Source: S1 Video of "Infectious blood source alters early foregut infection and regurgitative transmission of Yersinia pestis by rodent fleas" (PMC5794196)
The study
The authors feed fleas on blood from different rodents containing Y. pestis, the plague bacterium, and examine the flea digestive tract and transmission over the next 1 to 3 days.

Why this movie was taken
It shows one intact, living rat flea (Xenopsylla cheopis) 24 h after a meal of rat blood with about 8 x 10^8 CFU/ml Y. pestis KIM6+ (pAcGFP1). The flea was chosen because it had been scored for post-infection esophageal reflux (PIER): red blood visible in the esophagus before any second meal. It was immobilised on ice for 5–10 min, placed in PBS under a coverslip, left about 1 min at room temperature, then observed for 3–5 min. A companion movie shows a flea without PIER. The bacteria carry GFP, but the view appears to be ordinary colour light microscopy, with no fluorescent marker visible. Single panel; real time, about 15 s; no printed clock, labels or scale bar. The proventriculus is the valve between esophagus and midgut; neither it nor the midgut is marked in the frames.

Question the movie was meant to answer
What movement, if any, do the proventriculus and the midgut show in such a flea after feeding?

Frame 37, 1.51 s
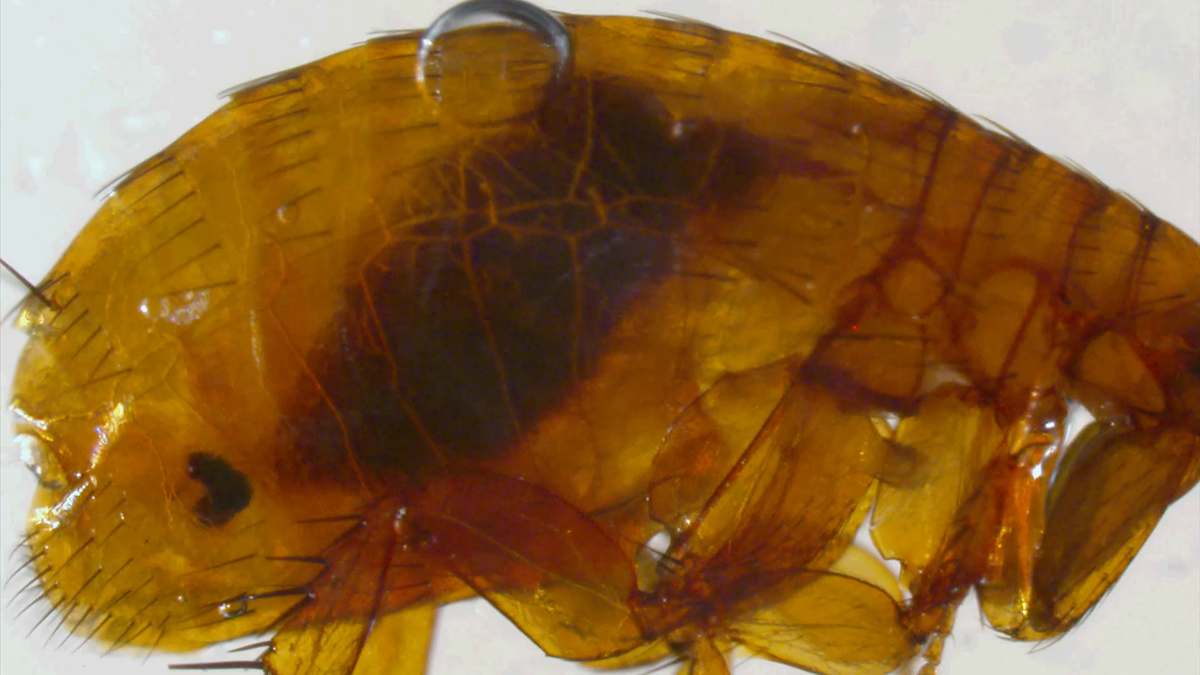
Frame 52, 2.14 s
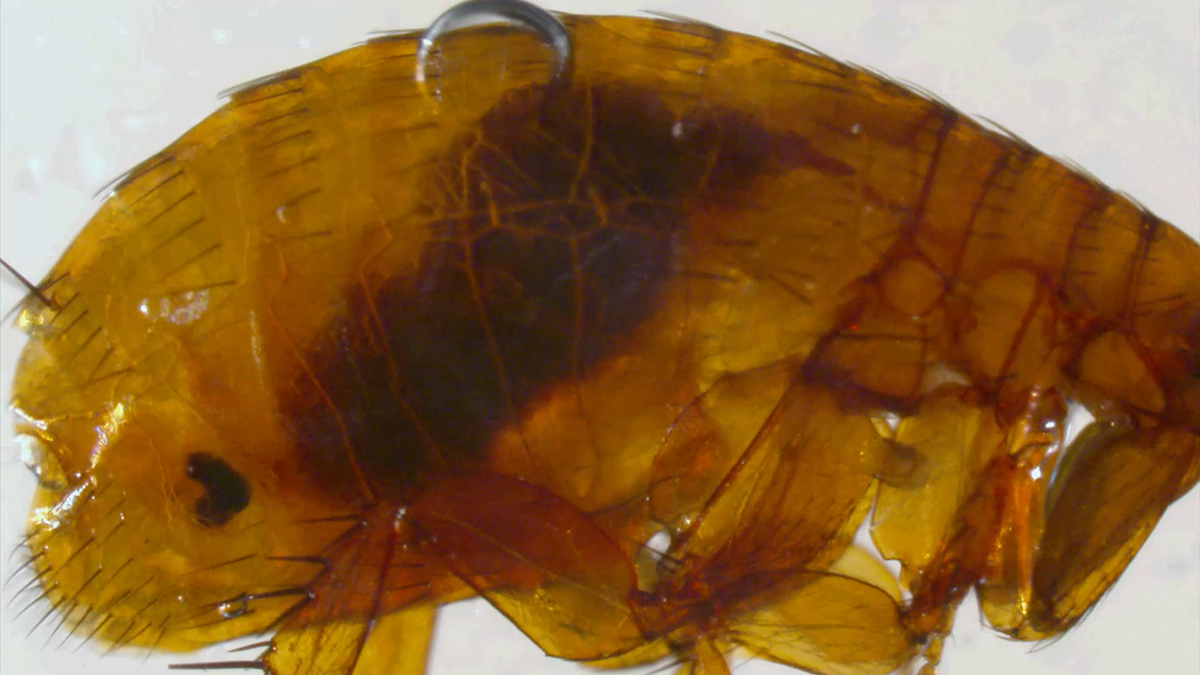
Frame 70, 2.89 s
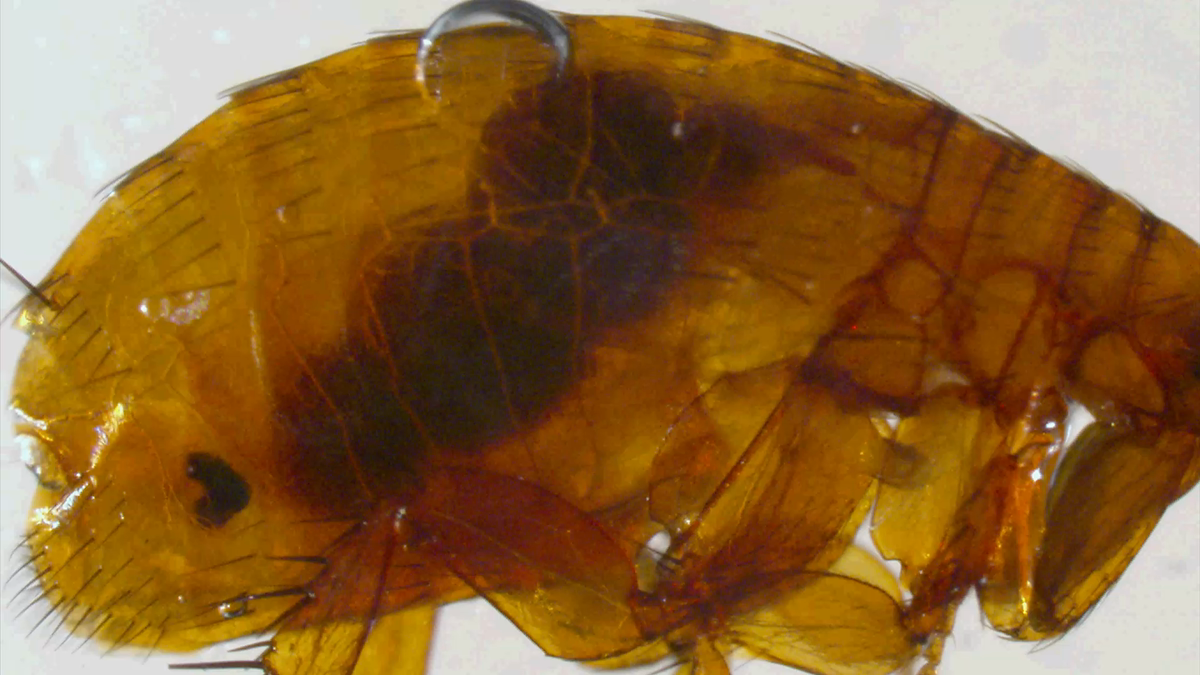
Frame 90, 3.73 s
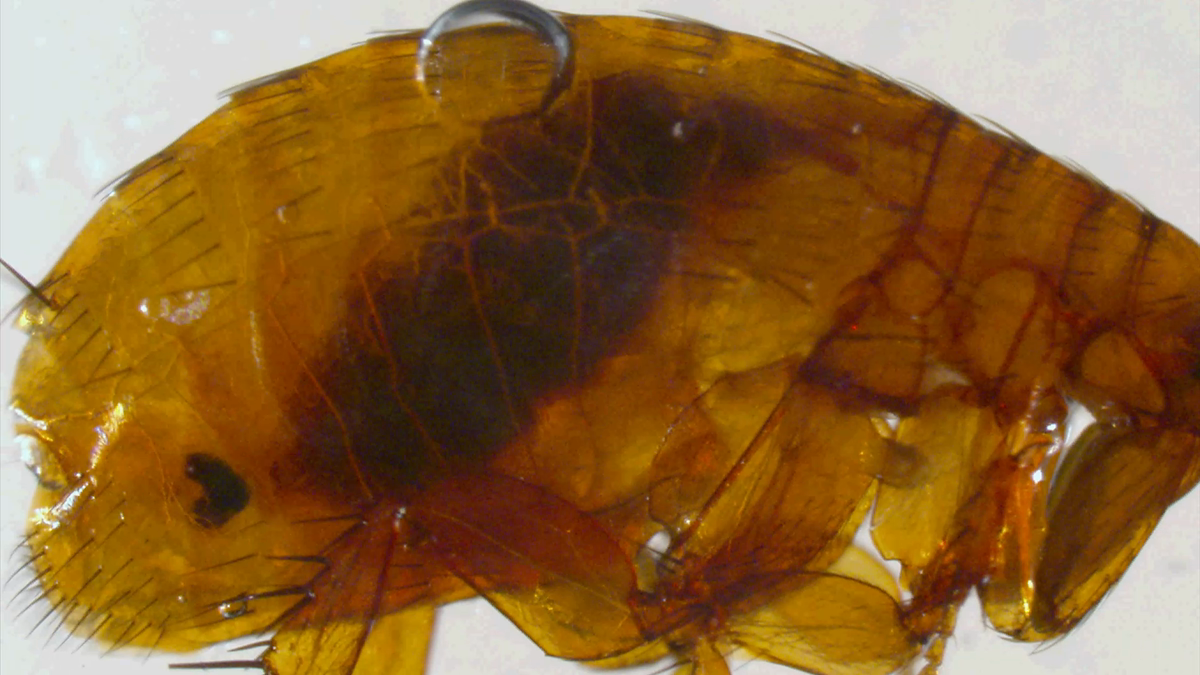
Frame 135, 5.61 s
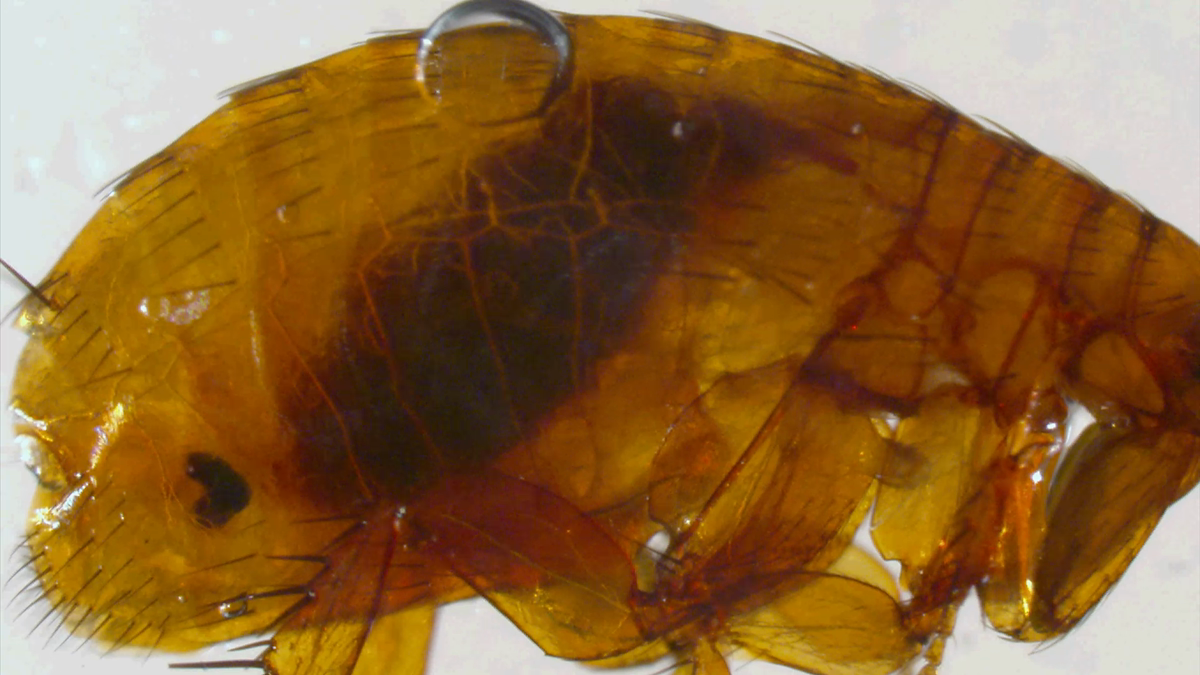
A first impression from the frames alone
The fed midgut repeatedly sends constrictions toward the head, like reverse peristalsis. Seen: dorsal and ventral margins narrow together, and the narrowing moves forward through the front lobe at about 1.1-1.9, 2.7-3.8, 3.9-6.0, 7.1-8.3 and 10.3-11.3 s. Overlying tracheae barely move, so this is gut motility rather than body movement. Inference: sequential circular-muscle contraction presses infected blood toward the valve again and again. In the companion flea without reflux, the earlier notes record mainly rearward or colliding constrictions. Forward bias could contribute to reflux or to seeding the valve with bacteria, or be normal mixing that varies between fleas. One flea cannot decide this.

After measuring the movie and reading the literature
Plague-infected flea gut squeezes mostly toward the head
In one living rat flea that had refluxed plague-infected blood, six of the seven ring-like squeezes seen in the front half of the stomach in 15 seconds travelled toward the head, while in the one filmed flea without reflux both full front-half squeezes started beside the throat valve and travelled toward the tail.

What cannot be tested comes first: there is one flea with reflux and one without, so nothing here shows that wave direction goes with reflux or causes it.

A fed flea's midgut is a muscular bag that keeps churning after a meal. The valve in front of it, the proventriculus, normally beats about twice a second. The movie shows a flea whose infected meal had already leaked into the esophagus. The first reader thought its midgut was sending squeezes toward the head.

Mostly it was. With the gut straightened and the darkness of its two edges plotted against time, six of seven front-half constrictions slope toward the head. Five of the six are also picked out by an automatic test without time windows; the earliest, a shallow one, is not separated. A Fourier direction test agrees (+0.59 and +0.50), though the ventral edge shows no bias in the last third. The cuticle moves less than a pixel while the gut narrows by tens of pixels, so this is gut movement.

The seventh counts against the claim. In the first half second, a dorsal constriction runs tailward and meets a headward one. The rear half has no agreed direction, and one wave clearly splits mid-sac and sends a branch tailward. So this flea's gut is biased headward in front, not reversed.

In the companion flea, both full front-half waves start beside the beating valve and run tailward (-0.79 and -0.62), and one meets a headward wave from the tail end. Its valve beats at 2.0 Hz; the reflux flea shows no such beat, as the authors report.

The most economical reading is that flea midgut waves can start at several places and spread away, and direction depends on which place is active. That both fleas show meeting waves supports this. A still valve could make front-end starts rarer in reflux fleas, but fullness, blood source, chilling and coverslip pressure are equally uncontrolled. The midgut neck darkens as the front lobe narrows, yet I saw no blood advance into the esophagus.

The source paper reports peristalsis and proposes that it pushes debris forward, without direction in the passages read; Figs 1, 2, 3, 5 and 7 show no motility. A later paper already discusses antiperistalsis in infected fleas and doubts its importance. What is left as new is a measured direction in two fleas. Blind scoring of wave origin in many reflux, non-reflux and uninfected fleas would decide it.

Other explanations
(1) Headward bias belongs to PIER: a still proventriculus removes the front starting site. FOR: opposite signs in two movies; companion valve beats at 2.0 Hz, reflux flea shows no 2 Hz peak. AGAINST: 1 flea versus 1; the tailward front wave at 0-0.6 s shows such waves may still occur in the reflux flea; reflux came before filming; no esophageal filling seen. About 15%.
(2) Gut fullness, blood source (S2 legend pools mouse and rat), chilling or coverslip pressure sets the direction. All uncontrolled; nothing on film separates them. About 13%.
(3) Body movement or codec artefact. AGAINST: cuticle shifts at most 0.9 px; repeated frames (about every sixth) and small jumps about every 23 frames cannot make sloping ridges on both margins. Under 2%.
(4) Passive bulging. Some swelling is passive, but both margins narrow together while summed OD stays within 2.1%. Under 5%.

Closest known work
Nearest: PMC7185726 (opened) discusses 'antiperistalsis' pushing Y. pestis from midgut into the proventriculus, citing the source paper, and argues it is not the main route. Same idea; no wave measurement in the passages read.
PMC5794196 (source, opened): same movie, peristalsis and static valve, no direction.
PMC4734780 (opened): uninfected X. cheopis, valve about 2 per s (companion here 2.0 Hz); its S2 video shows midgut peristalsis in a live fed flea, not viewed by me; no wave direction in the passages read. It could be a control.
PMC4405368 (opened): Rhodnius crop waves, front to back.
PMC2933646, PMC12654628, PMC7746306, PMC5230758, PMC13318020 (opened): nothing on wave direction found.
Left as new: the measured wave directions in one reflux and one non-reflux flea. Source ref 48 and older flea-gut anatomy could not be read and may describe direction.

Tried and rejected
Body motion as the cause: rejected (the cuticle part of a check crashed and was rerun there). Weak correlations of cuticle shift with front-lobe width (up to -0.5) exist, but at sub-pixel size.
'All front-half waves are headward': rejected by the 0-0.6 s dorsal component.
Whole-gut headward bias: rejected (rear half -0.36 dorsal, +0.46 ventral).
Hidden 2 Hz valve beat in the reflux flea: none; peaks at 1.27-1.6 Hz near the band edge look like leftover slow motion; the same test finds 2.0 Hz in the companion.
Blood entering the esophagus with each wave: not seen; tip OD range 0.09.
Regular whole-gut contractions near 0.7, 6.8 and 13 s: only three events, not claimed.
Speed comparison between fleas: no scale bar.
The spermatheca shifts up to 6 px late in the clip, and its vertical shift correlates with front-lobe width (r=0.52, range 2.7 px), so it is probably nudged by internal movement.
Component results depend on threshold: merged or threshold-specific components are listed in a check, including the companion's tail-end event at about 7 s, dorsal tailward but ventral headward.

